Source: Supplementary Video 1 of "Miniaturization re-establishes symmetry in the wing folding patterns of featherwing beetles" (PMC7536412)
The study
The authors use electron, confocal and light microscopy, 3D reconstruction and high-speed video to examine how this very small beetle folds and unfolds its hindwings. The wings are bristled: a narrow blade fringed with long setae, about 1 mm long including setae. At rest they are stored under the elytra (hardened forewings).

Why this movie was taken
It is the high-speed record of wing folding in live, wild-collected adults; no genetic treatment or stain is described. Two synchronized cameras at 90° to each other, under 850 nm infrared light, give two greyscale views of the same event: upper panel "TOP 45°" (from above at 45°), lower panel "BOTTOM 45°" (from below at 45°). The methods give 250 frames per second for folding; about half of the file's frames appear to be duplicates. The printed clock runs from 0 to 3.840 s. There is no scale bar.

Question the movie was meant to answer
How do the wings get from the open to the resting position, which body parts move and when, how do the left and right wings compare, and how long does it take?

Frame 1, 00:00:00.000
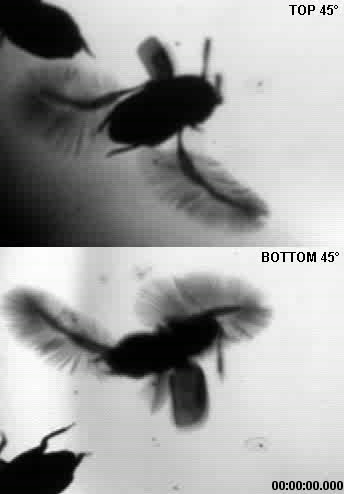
The system is a live *Acrotrichis* adult with its flight apparatus deployed. Each hindwing is a narrow cuticular blade whose fringe of long setae supplies most of the aerodynamic surface, and hardened elytra cover the wings at rest. As in other insects, the blade contains no muscles. Thoracic muscles acting through the small sclerites of the hinge draw the wing back, while creases and elastic cuticle determine where it bends. In many other beetles, repeated strokes of the abdomen then work the blade forward under the elytra, often helped by tiny spines on its back (in ladybirds, PMC5852455). The film can test how far this miniature beetle relies on the same steps, and whether left and right wings fold together or in turn.

At time zero, folding of the blades has not visibly begun. The beetle lies on its side rather than standing: taken together, the two views put the raised elytron out sideways, roughly level with the glass, so the back faces away from the cameras and the storage space is open. Both wings extend well beyond the body with their setae fanned out, but not as mirror images. The lower one, probably the left, reaches forward with its tip close to the glass, while the upper one, probably the right, trails behind with its tip most of a body length above it. Lying on one side could cause this asymmetry; a single frame cannot separate that from early hinge retraction of the trailing wing.

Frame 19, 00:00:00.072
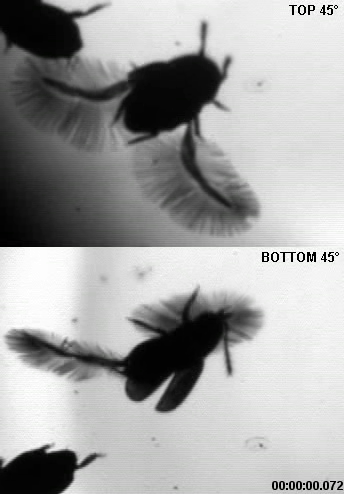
The beetle starts putting its flight apparatus away with the elytra, while both hindwings stay deployed and the body still lies on its side. Both elytra, not just one, prove to be raised at first, held out parallel from the back. They change little until about 0.032 s, then swing back toward the abdomen over the next 40 ms. From above, the projecting elytron merges into the body outline; from below, both now slant rearward with a gap still between them, so closure is incomplete. Muscles at the elytral bases probably drive this, perhaps with elastic recoil at the hinges.

Neither blade creases and the setae remain spread, so closing the elytra does not require folded wings. The body also turns and levers itself up from the glass, bringing legs into view, while the wing tips hardly shift; the lower wing's tip stays at glass level and may act as a prop. That wing ends up somewhat farther back relative to the body, but the turn prevents attributing this to active hinge retraction. No abdominal pushing is evident. Partly closed elytra might later form a cover against which the abdomen can work the wings.

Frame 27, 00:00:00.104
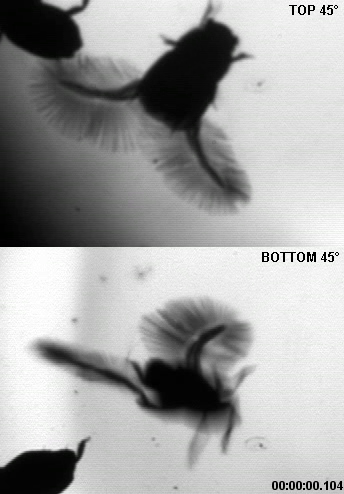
The beetle levers its body round between two wings that remain deployed and begins to tip over from its side, so true blade folding still has not begun. From above, the body axis swings roughly 30° while the wing tips hold almost still, then shift slightly with the body. The body's centre is raised about half a body length above the glass, and the lower wing, probably the left, still has its tip at glass level. Contact could therefore pin this wing, while drag on the spread setae could slow the other; the legs reposition and may drive the turn.

The turn brings both wings to similar sideways-and-backward angles. The earlier asymmetry therefore largely reflected a body twisted between its wings, which weakens the suggestion that the right wing had already been retracted at its hinge.

The roll is fastest in the last 8 ms. From below, the upper blade thins to an edge-on line and broadens again, yet its fringe stays fanned from above, so this is a changed viewing angle rather than seta collapse. The gap between the elytra narrows and is lost from view, but foreshortening prevents calling them fully shut. No crease or abdominal push is visible.

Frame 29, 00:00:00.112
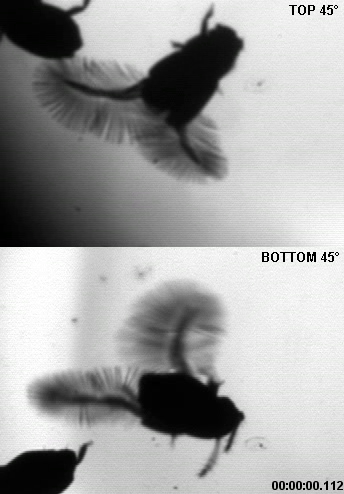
The beetle flips onto its back, and both open wings turn over with it; neither has begun to fold. Within 8 ms the body's centre drops from about half to about a quarter of a body length above the glass. The left wing's tip, until now at glass level, lifts clear by about a third of a body length, while the raised right wing sinks. These opposite shifts fit a roll that brings the elytra to face the glass and frees the left wing from possible contact with it.

The right wing, nearly edge-on from below just before, shows its spread setae again, which supports the viewing-angle explanation. The left wing looks shorter from above yet longer from below, so it has tilted rather than shortened by folding.

The back now forms a compact outline with a blunt rear edge, probably the elytra lying nearly flush over the abdomen. If so, the elytra reach close to their resting position before the blades crease. No abdominal push is visible, and the dark outline hides any small movement at the wing hinges.

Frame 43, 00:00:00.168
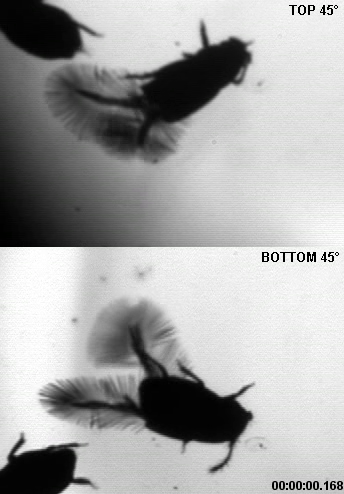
The beetle, now on its back, seems to begin retracting one wing, probably the left, while the other stays extended. Until about 0.144 s the body is still settling between two spread wings. It then nearly stops, yet the left wing swings toward the abdomen tip within about 16 ms. Movement relative to a nearly still body is the first good evidence for retraction at the hinge, probably by thoracic muscles acting through its sclerites.

From below, the retracting blade takes on a kink near its base, and the setae on its rear side crowd into a denser, straight-edged fan. This could be a first bend, but a twisting blade would look similar, so I would not call it folded. From above, both wings now emerge close together from beneath the rear of the elytra, which supports the elytra being closed first.

The right wing keeps its shape, so the wings start unequally. The exposed legs are raised well above the glass; a hind leg reaches back near the right wing without clear pushing. No abdominal stroke is visible yet.

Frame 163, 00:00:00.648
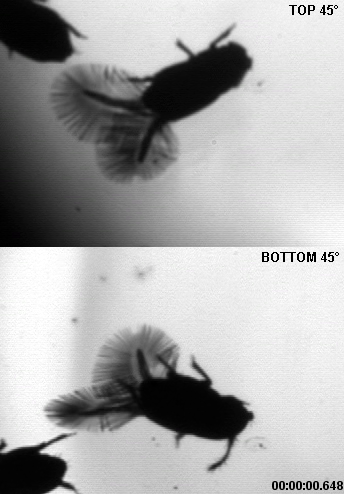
The beetle finishes drawing its first-moving wing, probably the left, toward the abdomen tip, then mostly holds both wings partly retracted while its abdomen starts to beat. By 0.248 s the setal fringes overlap behind the elytra, and this arrangement lasts about 0.3 s. Hinge retraction is thus separable from blade folding: thoracic muscles have probably brought the wings together, but the long blades still protrude and their setae remain spread.

In the lower view, the underside of the rear end sinks toward the elytra by about 0.38 s, moves away again by about 0.54 s and starts back, through roughly an eighth of the body's depth. The middle of the body changes far less, so this is probably the abdomen tip flexing rather than roll. The wings hardly shorten meanwhile, so these first strokes do not yet take them in.

The bend suspected near the wing base at 0.168 s has disappeared, so it was more likely a brief twist or hinge motion than a lasting crease. The left wing tilts nearly edge-on from above around 0.408 s, then recovers; between 0.568 and 0.648 s it swings again and the right wing tilts slightly, with changes that differ between views and so indicate reorientation. The legs keep moving, but leg-driven folding is unsupported.

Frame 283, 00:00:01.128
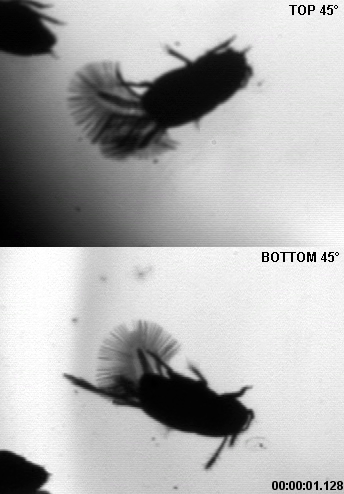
The beetle is now slowly drawing both wings in behind a body that barely moves, ending the earlier hold. The right wing's protruding part loses about a fifth of its length, mostly after 0.888 s. The two views share the body's fore-aft direction and the tip's sideways shift is too small to make up the loss, so tilt alone is an unlikely cause. Its base is probably sliding or bending beneath the elytra, where any crease is hidden.

The abdomen keeps flexing through this: its tip comes nearest the elytra at about 0.70 s, reaches farthest from them at about 0.85 s and is back by about 1.01 s. The quickest shortening, around 0.89–0.97 s, falls on that return. This is the first stroke here paired with clear uptake, and it suits an abdomen working the wings against the elytra, though one pairing does not prove cause.

Both blades also rotate. From below, the right wing turns edge-on, fastest around 0.888–0.968 s, yet its fringe stays fanned from above. The left wing narrows and its setae crowd from above, but it remains a broad fan from below, so its apparent shortening may be only tilt. The moving legs do not clearly push either wing.

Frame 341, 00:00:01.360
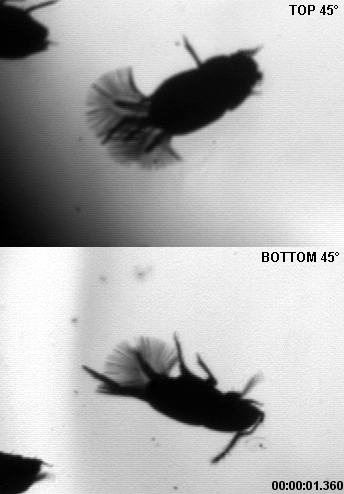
The beetle keeps drawing the wings in, but in an uneven rhythm that now follows a visible abdominal beat. The abdomen tip reaches farthest from the elytra at about 1.18 s and returns to them by about 1.32 s. The wings hold almost still until about 1.20 s, and retraction resumes on the return, mostly after 1.28 s. The right wing's tip moves forward farther than the body in both views, costing its protruding part roughly another tenth of its length. Drag or contact holding the wing back would have the opposite effect, so forward movement of the body does not explain this. The base is probably sliding or creasing further under the elytra, again as an abdominal stroke ends.

The left wing is harder to read. Its fan shortens from below but spreads more clearly from above, while the body slowly rolls on its back, so some of this is rotation. From above the wings now look more alike, each fan bordered by a dark edge that may be bunched setae. Most setae remain spread, so bringing the blades in still precedes collapse of the fringe. The legs wave repeatedly above the glass, without clear pushing on either wing.

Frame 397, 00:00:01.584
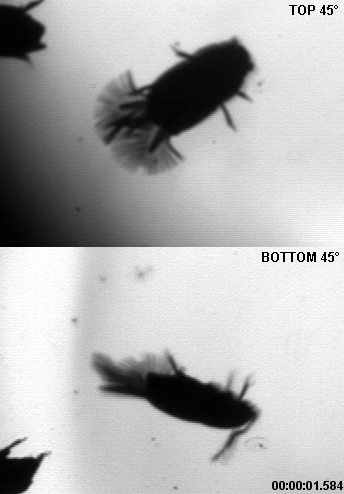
The beetle holds its wings half-retracted for nearly 0.2 s, then rolls and turns abruptly on its back, moving both wings. Until about 1.552 s the fringes barely change, although the abdomen completes another swing away from the elytra, farthest at about 1.50 s, and starts back. A stroke therefore does not always gain visible wing length. The legs keep waving, one briefly reaching down to about glass level. A hind leg reaches beside the right fan without visibly altering it, further weakening the case for leg-driven folding.

Within the last 32 ms the body broadens from above and narrows from below. The right wing, edge-on from below, opens into a brush, while the left fan flattens from below but lengthens slightly from above. These opposite changes mainly indicate rotation of the body with its wings, so I would not count the left wing as shortened. The right wing's tip does move slightly forward in both views without a matching body advance, so a little more of its base may have slipped beneath the elytra, although blur and roll make this tentative. The setae remain spread, so fringe collapse has yet to begin.

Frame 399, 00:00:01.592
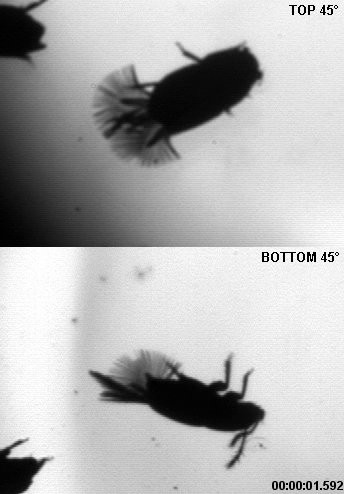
The beetle rolls back out of its abrupt turn within 8 ms, and both wings return with the body, so this is whole-body rocking on its back rather than a folding step. From above the body narrows again. From below its bent legs come back into view, the right wing turns edge-on once more, and the left fan reopens into a broad arc of separate setae. That recovery shows the fringe was only tilted, not collapsed. Swinging or pushing legs may drive the roll.

The right wing's tip lies no farther forward than before in either view, even slightly farther back, so the small extra retraction suggested at 1.584 s was more likely roll and blur.

From below, a small pointed projection now stands out at the rear corner of the body on the leg-bearing, underside edge. Its place fits the abdomen tip, held away from the elytra and the wing bases, and this is the corner that has been rising and sinking with the abdominal beat. Within 8 ms the roll prevents separating a stroke from a newly exposed corner.

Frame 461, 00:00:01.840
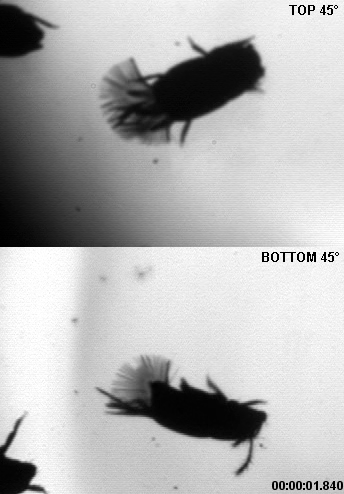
The beetle resumes bringing its wings in, modestly, as another abdominal stroke builds. From below, the rear corner sinks toward the elytra until about 1.68 s, then lifts away and squares off by 1.84 s, moving by more than a quarter of the body's depth while the mid-body depth hardly changes. Roll would change both, so this is probably the abdomen tip flexing away from the elytra.

The left fan lies closer to the body from above. From below, its forward part withdraws from along the flank, mainly between about 1.712 and 1.760 s, leaving a steeper front edge. The right wing's exposed part ends slightly shorter in both views. These gains come while the tip is still swinging out, so uptake is not confined to the return stroke. The bases are probably being drawn a little farther beneath the elytra, though residual tilt makes the amount uncertain.

A hind leg lines up with the left fan's front edge from below at 1.760 s, so a brush is possible, but the fan stays narrower after the leg moves away. The body keeps rocking and setae remain largely spread.

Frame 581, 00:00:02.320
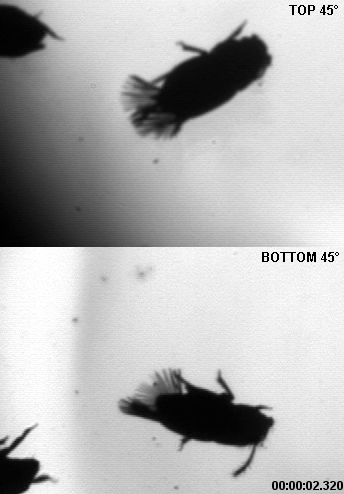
The beetle now takes up a clear further length of both wings across one full abdominal cycle, and this change outlasts its rocking. The fans protrude less behind the elytra in both views, by roughly a third from above. There is a small gain by 1.92 s as the abdomen tip starts back from its last outward swing, then a near hold until about 2.16 s. Meanwhile the tip comes nearest the elytra at about 2.03 s, giving the rear a long taper, and swings out again to a tall, blunt end by about 2.19 s, moving by over a third of the body's depth. The quick pull by 2.24 s falls at this farthest reach and the start of the return.

In that pull the wing tips move forward about twice as far as the head in both views, so movement of the whole body cannot account for all of it. The bases probably crease or slide under the elytra, and the timing now supports the abdomen as the drive. The tips slip back slightly by 2.32 s, and fringes that looked bunched from above at 2.24 s fan out again, so that was mainly roll, not lasting collapse.

From below, a hind leg repeatedly lies along the left fan's front edge. It might brush that wing, but the right shortens too, so leg action alone is an unlikely cause.

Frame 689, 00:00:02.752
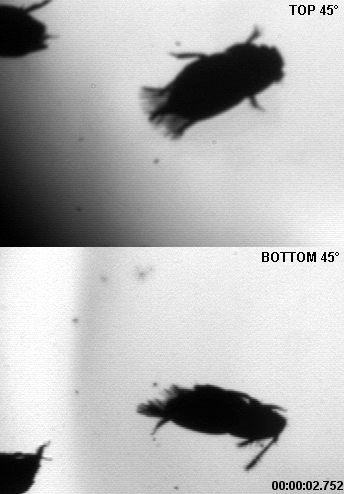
The beetle takes up another modest length of both wings on the next abdominal beat, then shifts headward along the glass carrying them. The right wing's exposed part shortens by perhaps a tenth to a fifth, mostly between about 2.39 and 2.61 s while the head stays nearly in place; after that its tip advances with the body. Over the same period the abdomen tip goes from close to the elytra (2.38 s) to farthest away (2.55 s), with part of the gain following as it starts back. Uptake around the farthest reach repeats the previous cycle, which suits an abdomen that works the hidden bases in.

The left fan changes more. From below its exposed height drops to roughly half by 2.54 s and stays low despite small rebounds; from above it loses less, so some of this is tilt. A hind leg lies along this fan early and bends across it at 2.68 s, when most of the loss has already occurred, but an earlier brush remains possible.

The blunt rear corner gives way to a tapered outline by 2.75 s, probably the abdomen tip returning toward the elytra at the end of the stroke. Separate setae still show, so the exposed fringe is shrinking by being drawn in rather than by visibly collapsing first.

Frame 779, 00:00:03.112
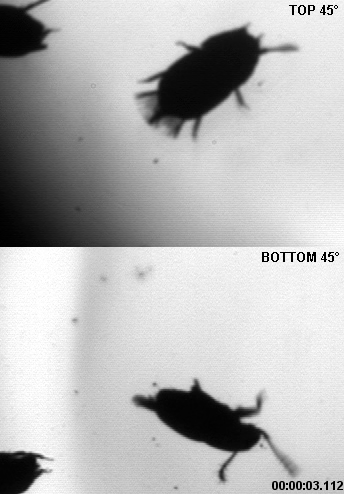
The beetle continues taking in a modest length of both wings while turning on its back, and parts of each fringe remain outside. From above, the head swings around and the body outline broadens. The fans now protrude about a fifth less than before, because the rear of the body comes back toward wing tips that hardly shift. This could mean the bases are creasing or sliding further under the elytra, but with this much turning and rolling the amount is uncertain.

From below, the left fan disappears from the flank by about 2.82 s, when the hind leg is stretched away from it. It stays visible from above, so it is mostly hidden or tilted rather than fully stowed. The remaining brush splays again around 2.99 s before narrowing, so lasting seta collapse is still unproven.

The blunt rear corner returns by 2.87 s, stands out most around 2.93–2.97 s and then sinks. Coming about 0.4 s after the previous outward swing, it continues the abdominal beat, now slightly slower; the concurrent roll alters its apparent size more than in earlier strokes.

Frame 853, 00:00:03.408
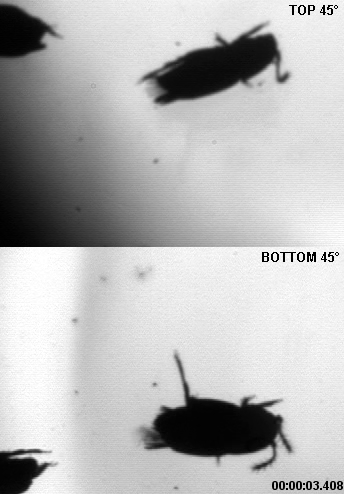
The beetle takes in more of both wings, leaving only a short brush outside, as it turns and rolls on its back. Exposed length changes little until about 3.31 s, then drops by 3.36 s and stays short; by the end it is about a third less in both views. The body's apparent length does not shrink over that step, so foreshortening alone is an unlikely cause, and the bases are probably creasing or sliding further beneath the elytra. From below, the rear end becomes tall and blunt at about the same time, near 3.34 s, as it did in earlier outward swings of the abdomen, although this body roll makes the stroke less certain. A hind leg seen from below points away from the brush, so leg pushing is again unsupported.

From above, one fan, probably the left, is lost from view by about 3.26 s, which may be overlap or tilt during the roll. A dark point persists beside the remaining fan. It could be part of the abdomen between the wings, but bunched setae, a leg or an elytral tip would look similar.

From below, the brush splays into separate bundles near 3.31 s, so the setae are still not permanently collapsed just before this uptake.

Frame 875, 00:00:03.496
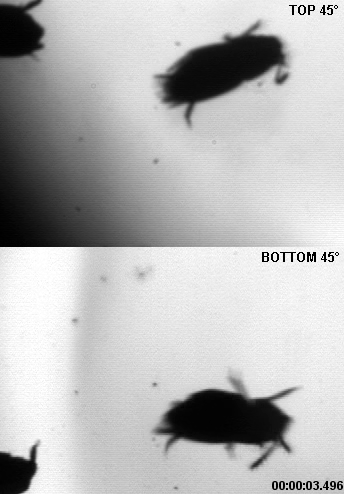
The beetle takes in a little more wing in one quick step, then holds the short remnant outside while it rolls and moves forward on its back. From below, the brush tip moves forward faster than the head, almost all by 3.440 s. The exposed fringe loses perhaps a third and its loose splay narrows to a small wedge. It stays so until 3.480 s, after which tip and head advance by similar amounts. Over the same interval the underside of the rear end draws in toward the elytra, as expected if the abdomen is returning from its outward swing, though rolling contributes. The bases are probably still sliding or creasing under the elytra. Whether the setae outside have bundled is unclear, since from above they still form a short fringe between dark edges.

A slender, leg-like projection lies beside the brush from below at 3.424 s, during the uptake, and is gone by 3.440 s. Hind-leg contact therefore cannot be excluded here, though a passing swing of the leg fits too.

From above, a dark edge beside the fan draws forward and separates from the flank as a slender strut; if this is the point noted at 3.408 s, it was more likely a leg than the abdomen tip.

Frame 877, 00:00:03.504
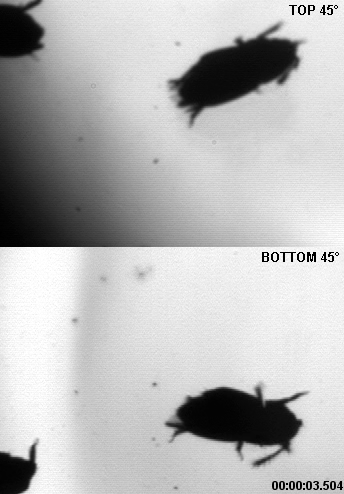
The beetle, still on its back, lurches forward and carries the short wing remnant with it, with no clear further folding. The body advances roughly a tenth of its length in 8 ms, and the tip of the exposed fringe moves forward by about as much as the head in both views. From above, the tip of a hind leg beside the body hardly shifts while the body passes it, and the two views place that foot about at glass level, so it probably pushes off the glass. The other exposed legs stay raised, so this is not ordinary walking.

From above, the pale fringe still shows between dark points at the rear, and from below it remains a small pale wedge. The setae outside are therefore not yet fully stowed. The slender strut along the flank is gone, replaced by a compact cluster of points at that rear corner. This suits a moving hind leg, although bundled setae may contribute. Such a leg could touch the fringe, but no shortening accompanies the change, and no abdominal stroke can be resolved in so short a step.

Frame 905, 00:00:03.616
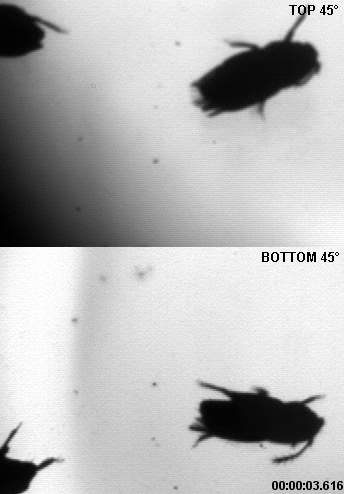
The beetle shifts forward in lurches on its back and carries the wing remnant with it, while folding appears to pause. The body lurches forward by 3.520 s, holds until about 3.584 s, then advances again. Over the whole interval, the rear fringe moves about as far as the head in both views, so no clear extra length has been taken in.

A hind leg stretches back past the fringe from above at 3.536 s. In the view from below, a blurred, leg-like projection lies beside the fringe until about 3.560 s. Neither pass leaves the fringe lastingly shorter, again arguing against leg pushing.

The dark points bordering the pale fringe remain when this leg stands clear of them and after it has gone. I therefore revise my 3.504 s reading: they are probably mostly bundled setae or wing edges, though elytral tips remain possible. From below, the underside of the rear end is closest to the elytra at about 3.53 s and then moves away, making the outline blunter. This is probably the abdomen starting another outward swing, with no uptake yet.

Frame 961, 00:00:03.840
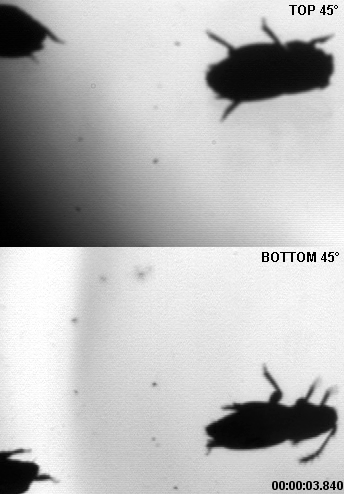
The beetle brings its wings essentially to rest, pulling in nearly all of the last exposed fringe in one quick step. From 3.616 to 3.760 s the remnant stays outside as separate dark bundles with no lasting shortening, even after a hind leg passes beside it at about 3.728 s. By 3.808 s it is almost gone from above, and at 3.840 s the rear is smoothly rounded, as expected with elytra covering the wings. From below, a small point persists that could be setal tips or a leg, so complete stowage is unproven.

The abdomen makes a last visible swing with this step. Its tip is farthest from the elytra at about 3.69 s; around 3.79–3.82 s a notch separates it from the elytral edge in the lower view, and by 3.840 s the rear has tapered as the tip closes toward the elytra. The body also rolls, hiding some fringe, but loss in both views favours real uptake.

Folding thus takes about 3.7 s from the first hinge swing, all with the beetle on its back: elytra close first, the wings start unequally, then both are taken in by intermittent pulls while the abdomen beats about every 0.35 s. The abdomen is the likely drive, though these silhouettes show only its edge and never the creases.

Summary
*Acrotrichis* separates drawing its wings back from stowing them. The blades contain no muscle, so thoracic muscles at the hinges probably swing them rearward, while creases and elastic cuticle shape the fold. The beetle starts on its side with both wings spread. It swings the elytra back at about 0.03–0.07 s, flips onto its back by about 0.11 s, and stays there, legs mostly raised, for the rest of the film. One wing, probably the left, swings toward the abdomen tip at about 0.144–0.168 s, and by 0.248 s the two fringes overlap behind the body. The abdomen tip then flexes away from the elytra and back about every 0.35 s, some ten times by 3.69 s, through an eighth to a third of the body's depth. After a hold of about 0.3 s, both wings disappear gradually beneath the elytra. Uptake is clearest after 0.888 s, near 2.16–2.24 s, at 2.39–2.61 s, at 3.31–3.36 s and at about 3.76–3.81 s, with pauses between. The exposed setae stay largely spread through most of this, and by 3.840 s the wings are essentially stowed. The abdominal strokes probably work the bases in, as in ladybirds (PMC5852455).

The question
The movie answers this partly. The elytra move first (0.000–0.112 s), then a hinge swing brings the wings together behind the body (0.144–0.248 s), and intermittent uptake with abdominal strokes follows (0.888–3.840 s). The wings start unequally, but both remain partly exposed at 0.648 and 1.592 s and both shorten by 2.320 s, so neither is clearly stowed before the other begins. The process takes about 3.7 s from the hinge swing, or 3.8 s from elytral closing. The legs show no consistent pushing on the wings. The film cannot show whether left and right creases match, how the blades stack, or whether the strokes cause uptake, because dark body outlines hide the contact. Left and right are inferred from an overturned body. A tiny part may remain exposed at the end, and this is a single folding event on the back, so timing may differ in a standing beetle.

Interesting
1. The abdomen beats through the folding, but wings gain length in only some strokes, with holds and slight slippage (2.24–2.32 s) between. From 1.7 to 3.0 s, shortening clusters around the tip's farthest reach from the elytra and stops late in its return. Spines on the abdomen or elytra may act as a ratchet, as proposed for ladybirds (PMC5852455). Confidence is high for the beat, moderate for its timing with uptake and low for the ratchet. Restraining the abdomen, electron microscopy of facing surfaces, and folding after the spines are coated or removed would test it.

2. The setae stay spread beyond the elytra while the blades are drawn in, and separate bundles still show at 3.31 s. The narrow space under the elytra may collapse the fringe passively. Confidence is moderate for the order and low for the cause. Drawing freshly detached wings through a slot of similar width, and filming beetles with part of an elytron removed, would test it.

3. The elytra close before the wings are taken in, and folding succeeds upside down, even while the body rocks and lurches. Neither a normal stance nor steady footing is therefore needed; the closed elytra, here pressed toward the glass, may form a surface against which the abdomen works. Confidence is fairly high for the order and posture and low for the function. Holding one elytron open should slow or stop uptake, and fast X-ray imaging could reveal the blades during each stroke. Filming upright beetles would show whether the 0.35 s beat is the same.

